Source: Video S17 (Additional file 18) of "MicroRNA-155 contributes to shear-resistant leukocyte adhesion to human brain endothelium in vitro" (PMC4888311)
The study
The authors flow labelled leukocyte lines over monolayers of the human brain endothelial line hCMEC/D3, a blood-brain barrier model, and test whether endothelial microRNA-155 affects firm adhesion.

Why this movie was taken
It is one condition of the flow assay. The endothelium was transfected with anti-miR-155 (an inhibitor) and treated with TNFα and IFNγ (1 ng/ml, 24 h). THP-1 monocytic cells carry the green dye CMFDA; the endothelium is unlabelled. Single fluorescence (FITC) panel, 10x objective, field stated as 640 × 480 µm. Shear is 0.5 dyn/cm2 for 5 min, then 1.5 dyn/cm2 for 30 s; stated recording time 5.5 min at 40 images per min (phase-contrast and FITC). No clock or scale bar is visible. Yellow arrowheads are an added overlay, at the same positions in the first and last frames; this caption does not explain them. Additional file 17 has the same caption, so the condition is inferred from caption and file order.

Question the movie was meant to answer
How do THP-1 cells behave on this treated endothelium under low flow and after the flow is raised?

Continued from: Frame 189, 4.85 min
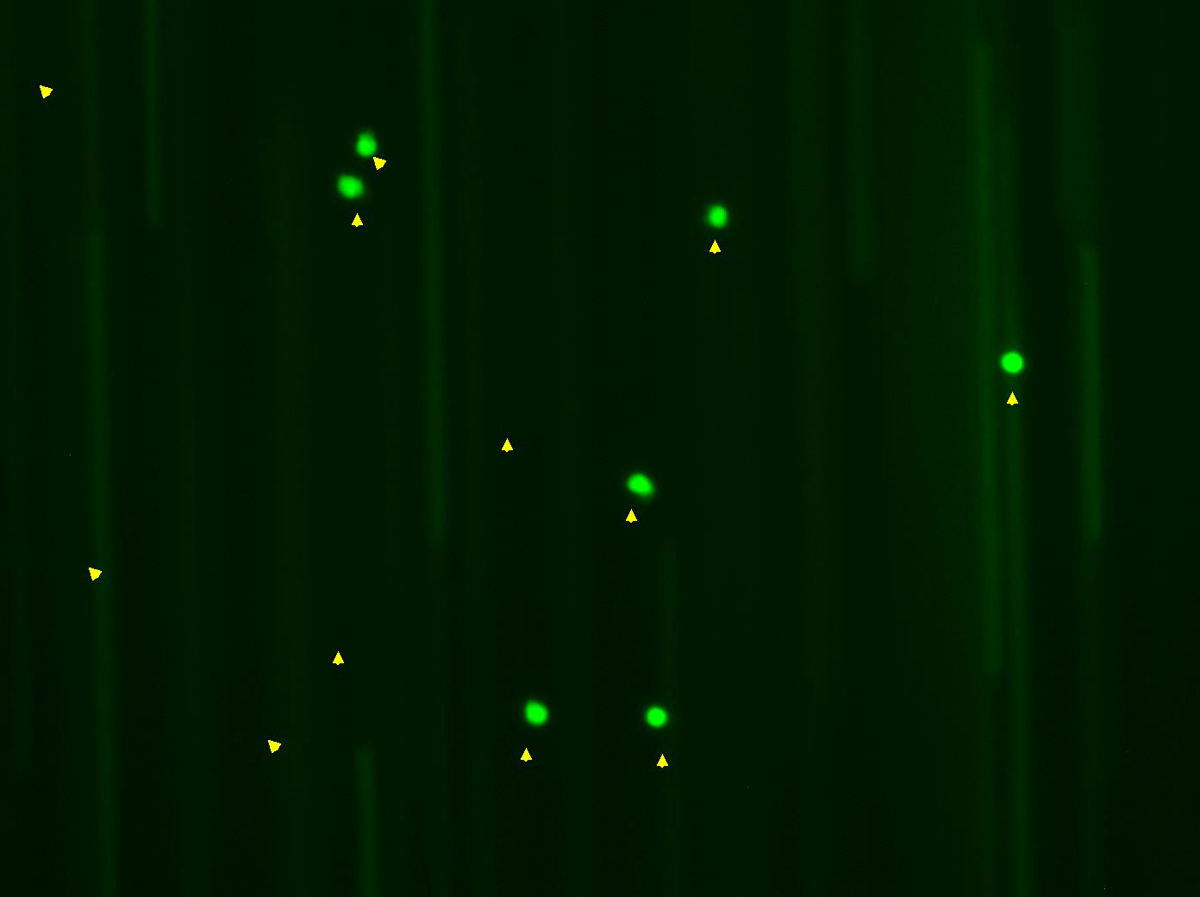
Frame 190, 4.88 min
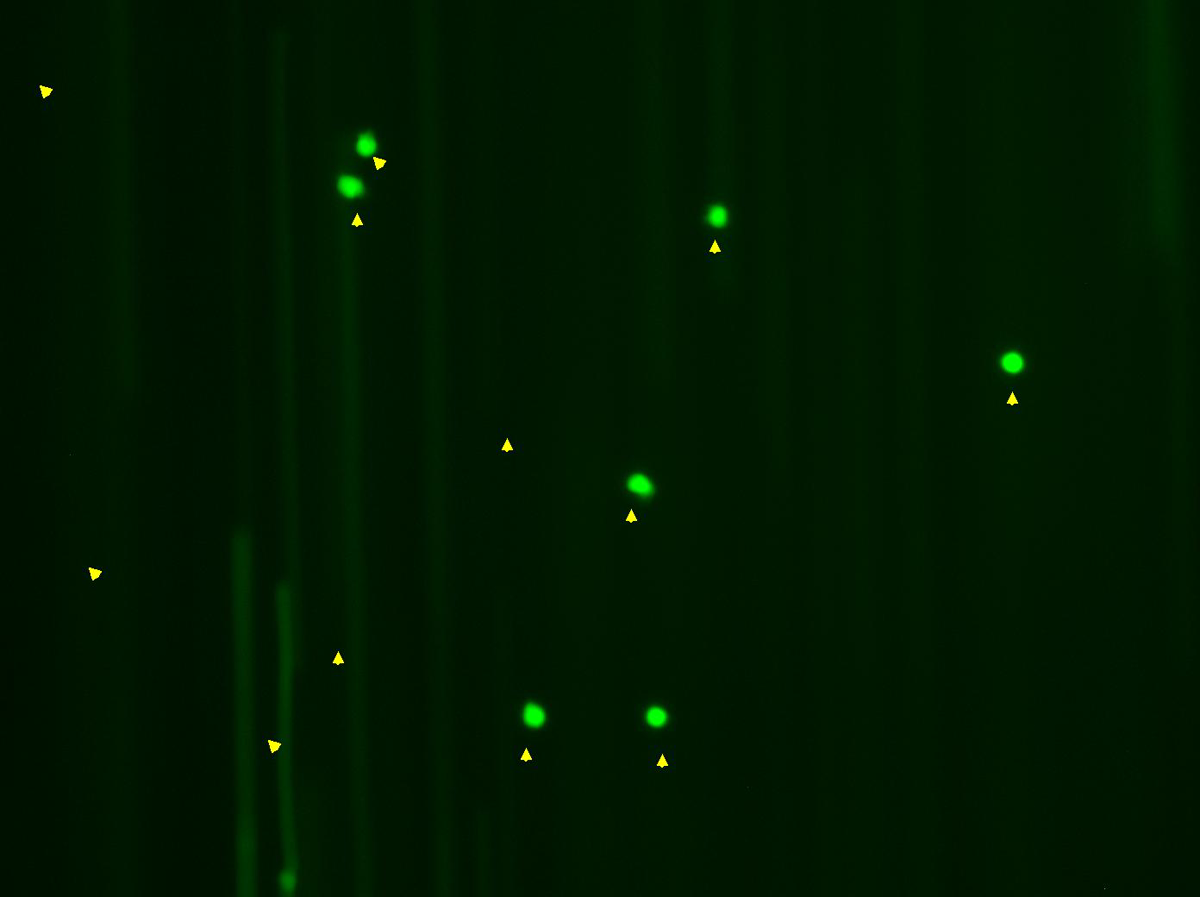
The newest THP-1 cell is probably changing from slow movement to arrest on the anti-miR-155-treated endothelium. It shifts only about 2 µm in roughly 1.5 s, partly downstream and partly sideways, so over three frames it has slowed from about 17 to 7 and now near 1 µm/s. That stepwise settling resembles what the earlier cells did before holding, as expected if added integrin bonds take up the load and the cell pivots on them. One interval cannot yet exclude a pause.

The other six cells do not shift measurably, the first now after over 75 s.

An eighth cell probably makes brief contact near the downstream edge: its CMFDA track of about 160 µm ends in a compact knot. The knot is dimmer than the held cells, so it probably braked only for the last part of the exposure, or lies slightly out of focus. Capture is not shown.

Passing streaks are no longer than before, so there is no sign yet of the higher shear.

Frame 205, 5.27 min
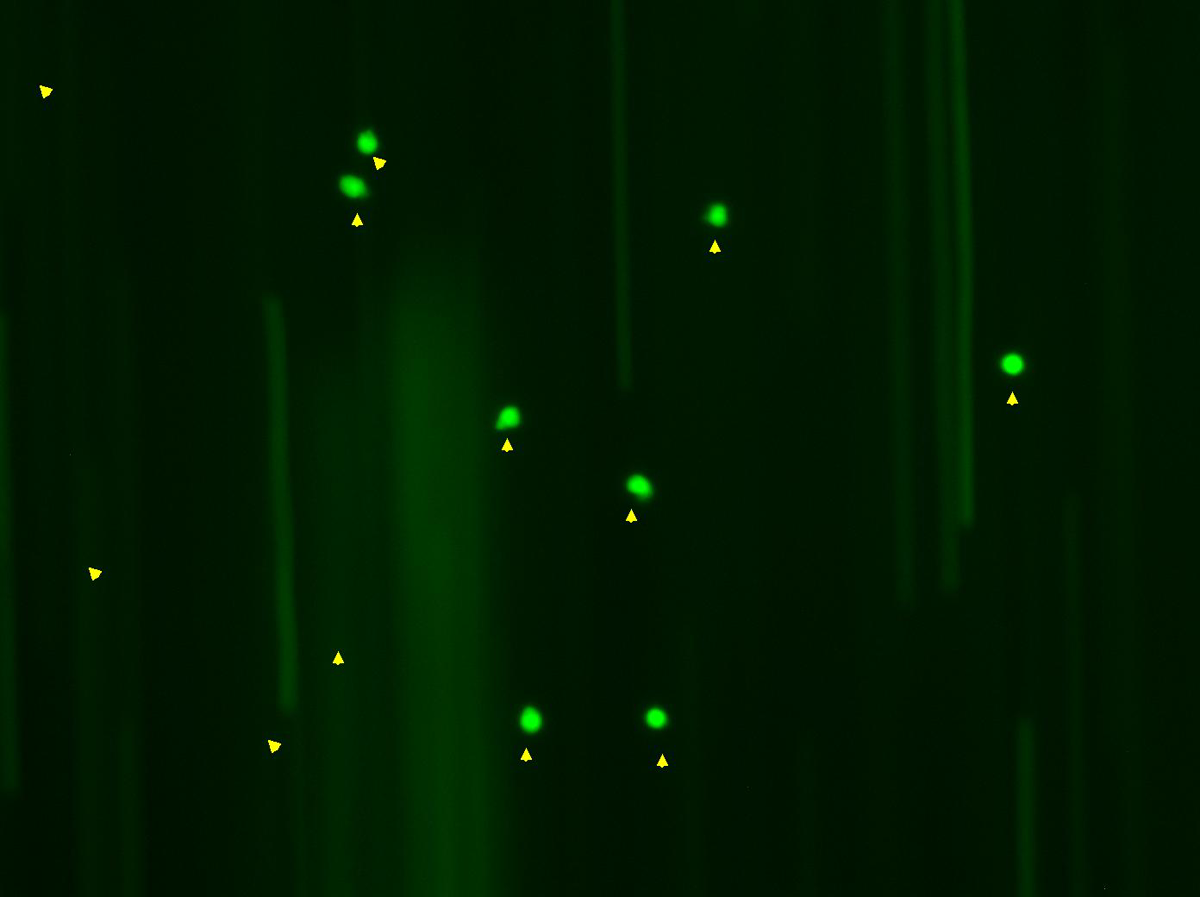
The anti-miR-155-treated endothelium has caught another THP-1 cell, bringing the number held to eight. The newcomer appears by 5.22 min beside a previously empty arrowhead, then slips about 3 µm, as much sideways as downstream, in 3 s. Like earlier arrivals, it is probably settling as more integrin bonds take up load. It has a small bulge on one side, but this came with it and is not evidence of spreading. Its approach was not caught.

The seventh cell settled about 2 µm by 4.96 min and has since held for about 18 s, which supports arrest. The contact near the downstream edge left no held cell in view. The other six stay bound, the first for about 100 s, but not perfectly still: one has crept about 3–4 µm across the flow since 4.36 min, and its close neighbour about 2 µm upstream since 4.57 min. Such opposed movements fit slow crawling or reshaping better than drag.

By protocol, shear should rise at 5 min, yet near-wall cells still leave complete tracks of roughly 220–275 µm, with no clear threefold acceleration. Differences in height blur this comparison, so survival at 1.5 dyn/cm2 is not yet established.

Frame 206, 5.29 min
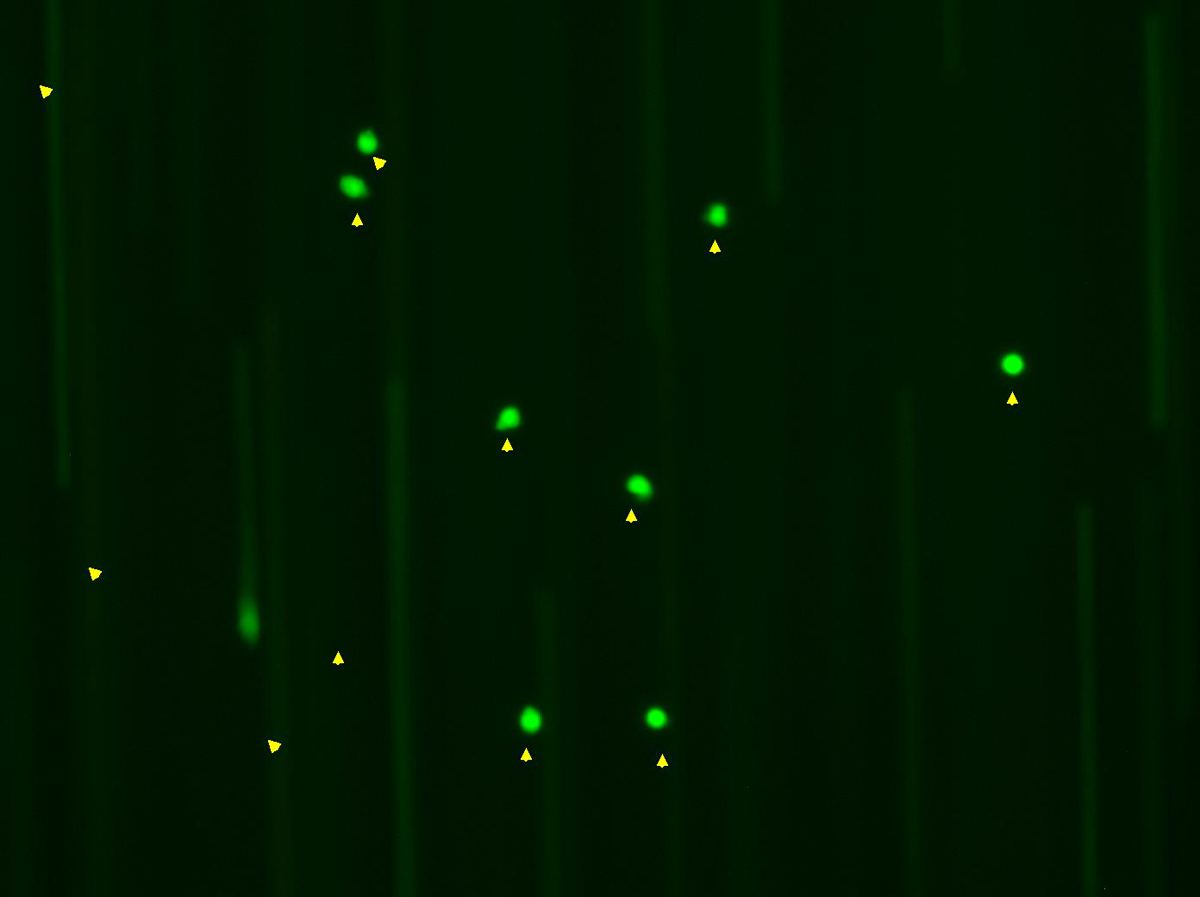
Another THP-1 cell is probably making its first load-bearing contact with the anti-miR-155-treated endothelium, but it is slowed rather than held. Its faint CMFDA track of roughly 135 µm ends in a knot about 25 µm long, twice a cell's length, so it was still creeping as the exposure closed. The knot is dimmer than the held cells, as expected if braking filled only part of the exposure. A few early bonds, perhaps VLA-4 on VCAM-1, could do this. Earlier knots led both to arrest and to release, so its fate is open.

All eight held cells stay put, including the newest, which no longer slips measurably; its bonds may now balance the drag, though about 1.5 s is brief.

One near-wall cell leaves a complete track of about 220 µm, similar to those before 5 min. Shear still shows no clear rise, so these arrests are not yet evidence of resistance to 1.5 dyn/cm2.

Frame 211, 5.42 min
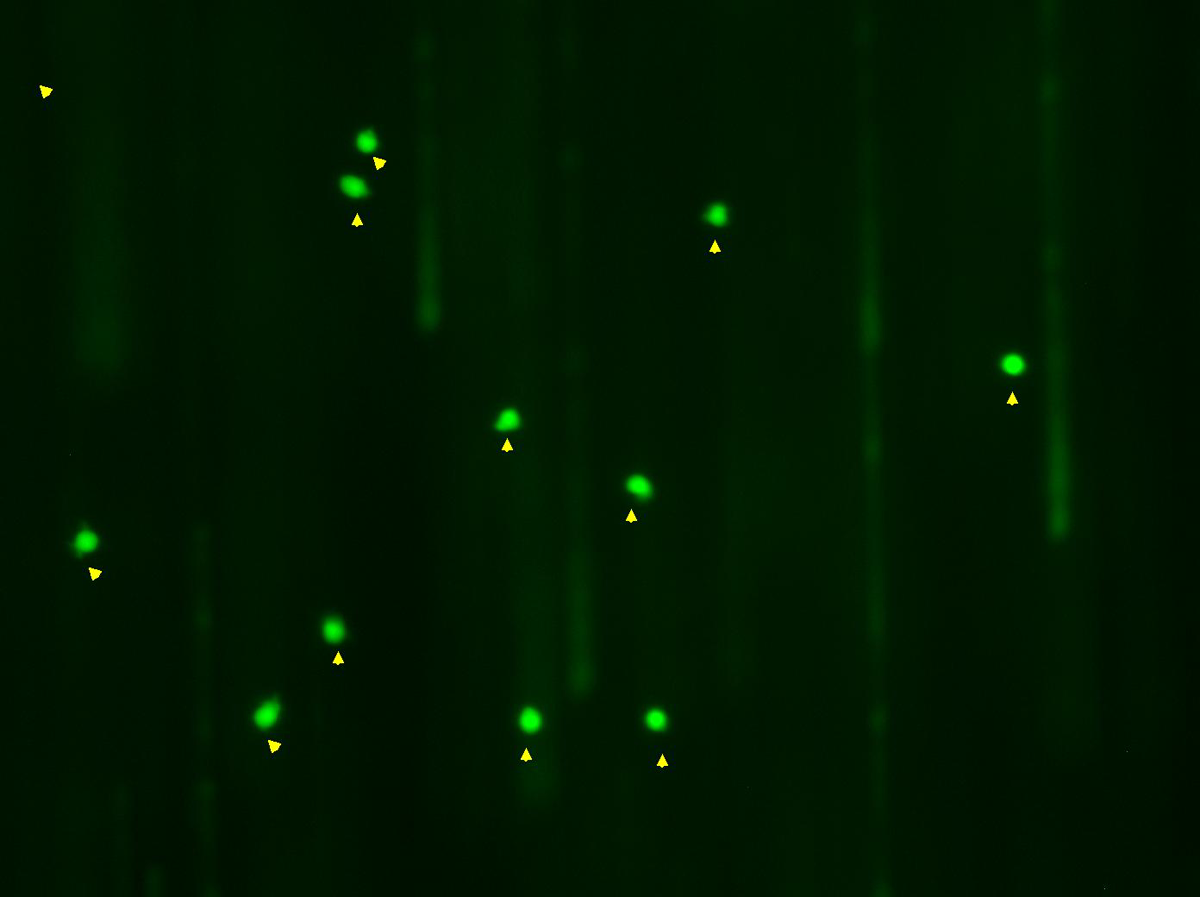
The anti-miR-155-treated endothelium now holds ten THP-1 cells, with an eleventh just arriving. The cell braking at 5.29 min probably slid on about 50 µm and was caught by 5.32 min, near a marked site slightly off its lane; it has held for 6 s, so its first bonds slowed it and later ones stopped it. A tenth appears by 5.37 min and holds for about 3 s. Its tiny projections came with it and may be membrane protrusions or attached debris, so they are not evidence of spreading. The eleventh is seen only at 5.42 min, so arrest is unproven. Seven of the eight older cells have not shifted measurably; the eighth began to slip by just under 1 µm downstream at 5.40 min.

The flow itself fluctuates: a few passing cells leave slightly beaded tracks at 5.37 min, and at 5.42 min many do, and even a broad streak from one high overhead brightens at its end, where adhesion cannot explain it. Four other recordings of this series show the same beading at about 5.4 min, so it is probably a timed step of the assay, such as the pump being switched toward 1.5 dyn/cm2. Sustained higher shear is not yet evident.

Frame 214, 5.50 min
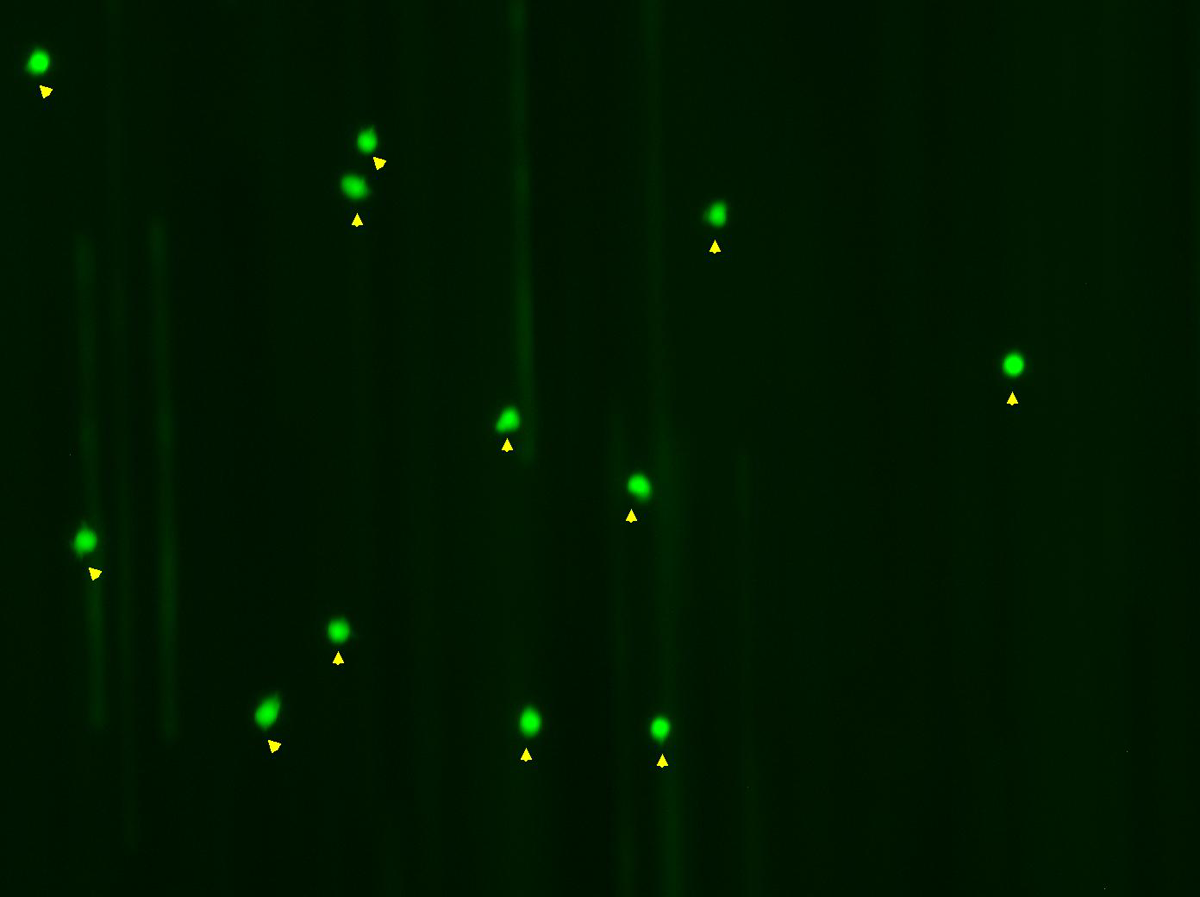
The anti-miR-155-treated endothelium keeps every THP-1 cell it held and gains a twelfth, so all twelve marked sites are now occupied. The newcomer appears by 5.47 min and shifts about 2 µm, mostly sideways, by 5.50 min; arrest is unproven.

The held cells visibly feel the flow disturbance. At 5.45 min, just after the beaded tracks, the eight longest-held cells that could be measured all become longer along the flow relative to their width, by about 6–23%, and remain so at 5.50 min, without covering more area. This fits stronger drag stretching cells on fixed bonds, but a small optical shift at the same moment could mimic it. One held cell also yields, slipping about 1 µm and then nearly 4 µm downstream in the last two intervals, and the eleventh settles about 3 µm before steadying. Neither detaches.

The arrowheads therefore probably mark the cells present at the end, rather than contact sites in general, as suggested earlier.

Two near-wall tracks of about 270–285 µm still show no threefold acceleration, so resistance to sustained 1.5 dyn/cm2 is not demonstrated. Firm adhesion clearly survives anti-miR-155, but whether it is reduced requires the control count.

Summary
Flow carries THP-1 cells to the endothelium, and bonds at the wall decide whether they stay. The integrins VLA-4 and LFA-1 probably grip endothelial VCAM-1 and ICAM-1, but no adhesion molecule was imaged. No THP-1 signal was detectable until 1.06 min, when the first faint, broad CMFDA bands passed high in the stream; narrower tracks from about 2.2 min suggested that cells were sinking toward the wall. The first lasting capture was in place by 3.59 min. Three cells were held by 4.29 min, six with a seventh braking by 4.85 min, and all twelve marked sites were occupied by 5.50 min, although the last two arrivals had little time to prove arrest. Some contacts ended in release, but no cell that had stopped firmly was lost. Captures became more frequent as near-wall traffic increased, so supply probably set much of the timing. The endothelium is invisible, so its response cannot be followed.

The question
The movie answers it partly. Under low flow, THP-1 cells adhere to anti-miR-155-treated endothelium: captures accumulate at 4.26, 4.85 and 5.50 min, usually after fast drift and abrupt braking within one or two frames, with little rolling seen. The empty frame at 0.00 min and the unbound streaks at 2.61 min show that late adhesion partly reflects late delivery. Held cells remain after 5 min, but tracks show no sustained threefold acceleration. A flow disturbance at 5.42 min recurs at about the same time in four companion recordings, so it is probably a timed pump step; from 5.45 min the held cells measured are stretched along the flow, and none detaches. That is only a few seconds, without faster passing cells, so resistance to 1.5 dyn/cm2 is not demonstrated. Whether the inhibitor reduces adhesion cannot be read from single fields: the companion with scrambled inhibitor carries 14 marks against 12 here, the one with the same caption as this movie about 30, and the unstimulated anti-miR-155 one only two. Cell supply is not matched between them, and the condition itself is inferred from file order.

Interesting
1. Newly caught cells slow in steps, slipping from about 2 to 36 µm over one to three frames before holding (at 4.26, 4.49 and 4.88 min). Additional integrin bonds, or membrane tethers that stretch and absorb the load, could do this; such tethers, each held by several VLA-4 bonds, are reported for THP-1 cells on VCAM-1 with chemokine [PMC3656870]. The slowing is clear but the mechanism is a guess; faster imaging with VLA-4 or LFA-1 blockade would test it.

2. A cell that braked at 4.49 min may have been recaptured about 140 µm downstream at 4.52 min. A failed tether could keep a cell near the wall or prime its integrins. Identity is only probable; high-speed tracking could compare capture rates after a first contact with those of untouched cells.

3. Some held cells creep a few micrometres between 3.59 and 5.50 min. The first moves about 5–6 µm upstream, another about 5 µm sideways and its close neighbour about 3 µm upstream, so neither stage drift nor drag explains it. Some outlines also become less round. This could be early crawling or reshaping, with moderate confidence. Longer phase-contrast imaging with actin or Mac-1 inhibition, and fixed beads to measure drift, would distinguish these.

